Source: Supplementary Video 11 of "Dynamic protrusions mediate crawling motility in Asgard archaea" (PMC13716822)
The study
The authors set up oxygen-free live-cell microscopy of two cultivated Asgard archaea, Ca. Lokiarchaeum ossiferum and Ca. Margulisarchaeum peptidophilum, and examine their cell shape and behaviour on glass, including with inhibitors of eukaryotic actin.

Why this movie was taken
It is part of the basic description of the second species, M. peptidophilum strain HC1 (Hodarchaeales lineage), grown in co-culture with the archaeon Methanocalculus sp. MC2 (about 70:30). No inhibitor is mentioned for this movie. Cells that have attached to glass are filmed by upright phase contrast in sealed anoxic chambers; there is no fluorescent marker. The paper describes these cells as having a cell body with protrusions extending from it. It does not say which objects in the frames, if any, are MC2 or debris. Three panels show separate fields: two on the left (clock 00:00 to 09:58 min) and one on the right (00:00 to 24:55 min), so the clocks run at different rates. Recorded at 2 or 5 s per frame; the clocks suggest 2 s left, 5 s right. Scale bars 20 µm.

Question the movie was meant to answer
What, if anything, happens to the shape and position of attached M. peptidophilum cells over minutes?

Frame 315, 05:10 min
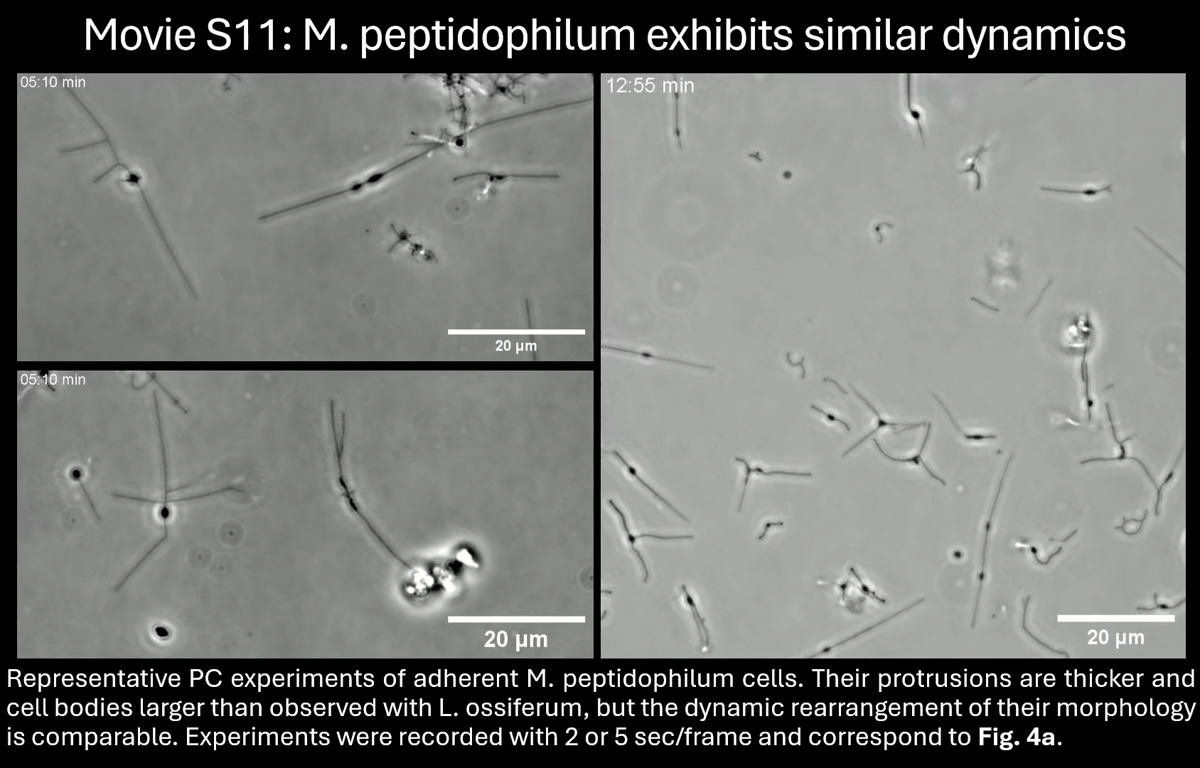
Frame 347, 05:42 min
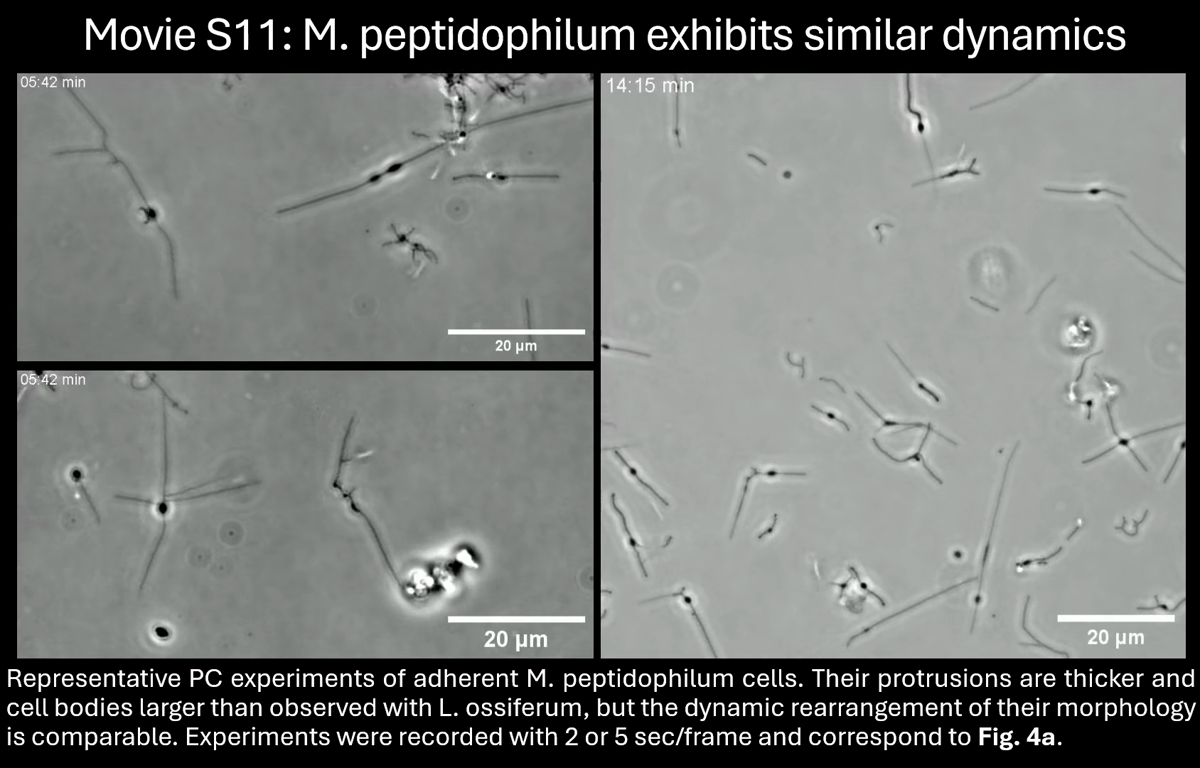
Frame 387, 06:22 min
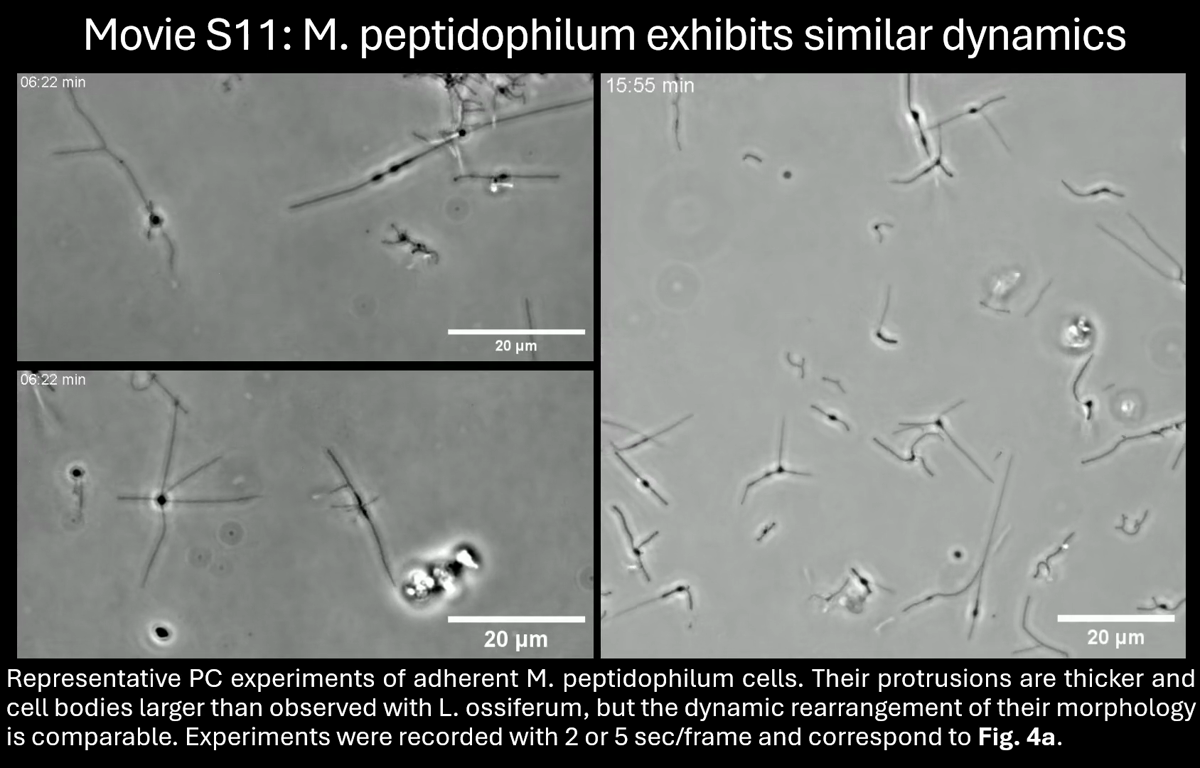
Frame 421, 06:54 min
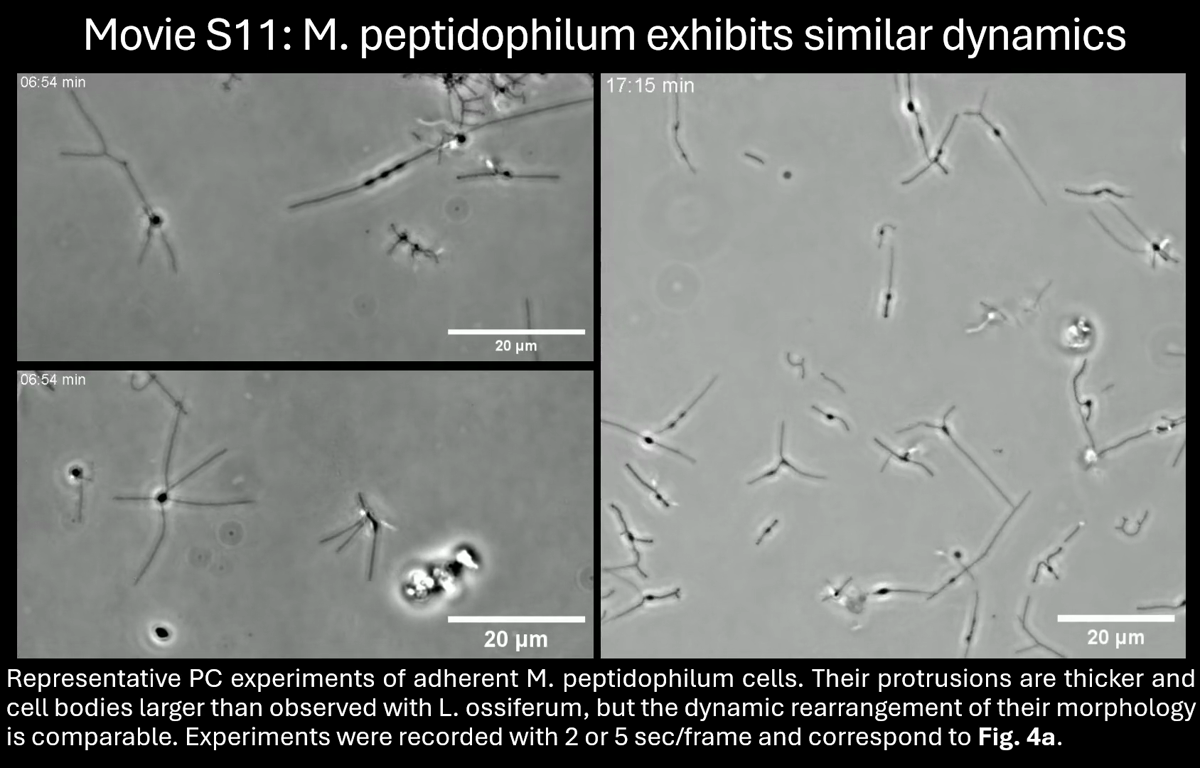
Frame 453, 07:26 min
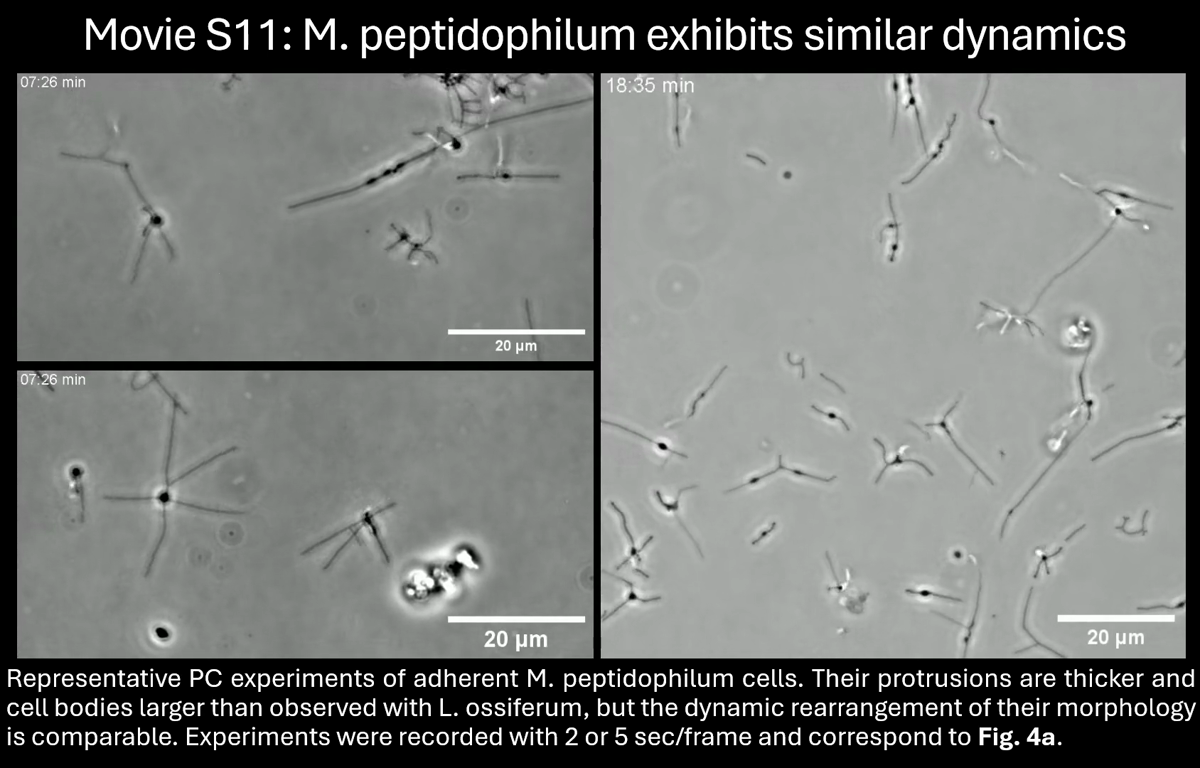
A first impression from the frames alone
An anchored body starts to creep when one arm reaches a neighbour's thread, and stops after an opposing arm makes contact. Frames show: the body holds its place for about 5 min, then creeps about 4.5-5 µm toward its upper arm between about 05:10 and 08:32. The upper arm's tip arrives at the end of the looped neighbour's thread at about 05:00-05:10, is kinked there by about 06:16, and stays there to the end. A different arm crosses the left neighbour's arm at about 08:16, and the creep stops at about 08:32. The looped neighbour is not visibly dragged. Inference: the contact may act as an anchor for slow traction, and the second contact may balance the pull. My notes recorded the creep and the contact separately and did not link their timing. It is one cell, so the match may be chance.

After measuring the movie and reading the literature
Creep starts before the arm reaches its neighbour
One star-shaped Asgard archaeon does creep about five micrometres across the glass in three bursts, but it starts before its arm reaches the neighbour and nearly stops once the arm rests across it, so contact did not start the movement, which looks like the crawling already described.

The tests that would decide the mechanism, cutting an arm or scoring many contacts against shuffled times, were not possible or not run. What can be tested here is the order of events in one cell, and that order goes against the proposal that contact starts the creep.

The cell has a dark body and several straight arms. Its creep is real: nearly still for about four minutes (0.72 µm), then 5.6 µm toward its upper arm, then a stop at about 08:30, after correcting for 1 µm of opposite drift.

Sustained creep begins at about 04:15, while the upper tip is still short of the neighbour's thread. First touch is about 04:52-05:00, after which the arm swings from side to side for another minute. The second burst starts during that time, 20-32 frames after first touch, so a helping role is not excluded. When a lasting crossing forms, at about 06:02-06:18, the body slows from 1.9 to 0.4 µm/min; none of the three bursts begins there. In the third burst the tip lies some micrometres beyond the crossing (by eye), not what a simple fixed grip at the tip would show.

The stop does follow the left arm's second crossing by about 20 s. A random time precedes a stop within 20-30 frames 14-20% of the time. The left arm also crossed that thread early on, when the body was nearly still, but a small upward shift occurred then too, and the arm let go about a minute before creep. A brake is possible but rests on one cycle.

Two of two M. peptidophilum comparison cells creep in bursts with no visible contact by the leading arm: one in the upper-left field (12.7 µm, then 0.4 µm; its rear arms reach the panel edge) and one in Movie S12 at 5 ng/ml swinholide. The upper-left cell also starts at about frame 250, but the two cells' speeds do not correlate over the movie (0.08, p = 0.28). In Movie S6 one L. ossiferum arm meets an object before the body is drawn to it, so contact may matter elsewhere.

The paper already describes bodies following leading protrusions by pulling or gliding at a few µm/min in this species. In review the authors reported no more persistent motility near neighbours so far, and rare reaching between L. ossiferum cells. No figure could be viewed, and the Reporting Summary has no readable text. I conclude that this is most likely ordinary start-stop crawling. Timing is measured; adhesion to glass is inferred.

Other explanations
(The probabilities below and above are not exclusive; contacts may modify ordinary crawling.)
(a) Contact with the looped thread STARTS the creep: about 3%. Against: sustained creep starts about 40 frames before first touch; slowing at lasting contact. For: the second burst starts 20-32 frames after first touch, and the direction fits.
(b) The established crossing assists the third burst: about 15%. For: 2.4 µm toward it in 451-517. Against: the burst starts about 75 frames after the crossing is established, while the tip advances beyond it.
(c) The left-arm contact brakes the body: about 12%. For: body nearly still during the first crossing; stop about 20 s after recontact. Against: the arm left the thread by about 201, roughly a minute before creep; the small early upward shift (51-65) happened during the crossing; peak speed coincides with re-approach; a random time precedes a stop within 20 frames with probability 0.14 and within 30 with 0.20, before allowing for choosing the events afterwards.
(d) A disturbance shared by both left fields: the upper-left cell also starts a run at 247-251. Speed correlation over the whole movie is only 0.08 (circular-shift p = 0.28), debris moves 0.22 px over 251-271. Not supported; about 3%.
(e) Stage drift as cause: excluded; about 1 µm, opposite direction.
(f) The arms merely overlap at the crossings without adhering: undecidable in phase contrast, about 50%; compatible with the best explanation.

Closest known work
PMC13716822 (opened; source and nearest): same species and movie, same leading-protrusion crawling; it has no timing of body movement against arm-neighbour contact in the passages read. What is left as new is only the negative timing result in one cell. Its Movie S6 top-left shows an L. ossiferum arm meeting an object at about 01:06 and the body drawn there by about 02:10. PMC9834061 (opened): L. ossiferum, protrusions connecting cell bodies, persistent contact judged not obligate; the passages read report no live movement. PMC11178785 (opened, keyword passages): archaeal twitching by pilus retraction; different appendage. PMC2927909 (not opened, abstract only): contact inhibition of locomotion in other cells.

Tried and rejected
Automated upper-arm tip tracing failed (it ran onto the loop and lost out-of-focus tips) and was discarded. Drift was tested on debris and rejected. Onsets were checked at three thresholds. A shared disturbance of both left fields was tested and not supported. The Movie S6 tracker lost the final approach, so that case is described from frames. S12 DMSO cells were not counted as contact-free. A many-cell contact test with shuffled times was not run: crossings in the crowded right field are too ambiguous to score. Arm cutting cannot be done on a movie.

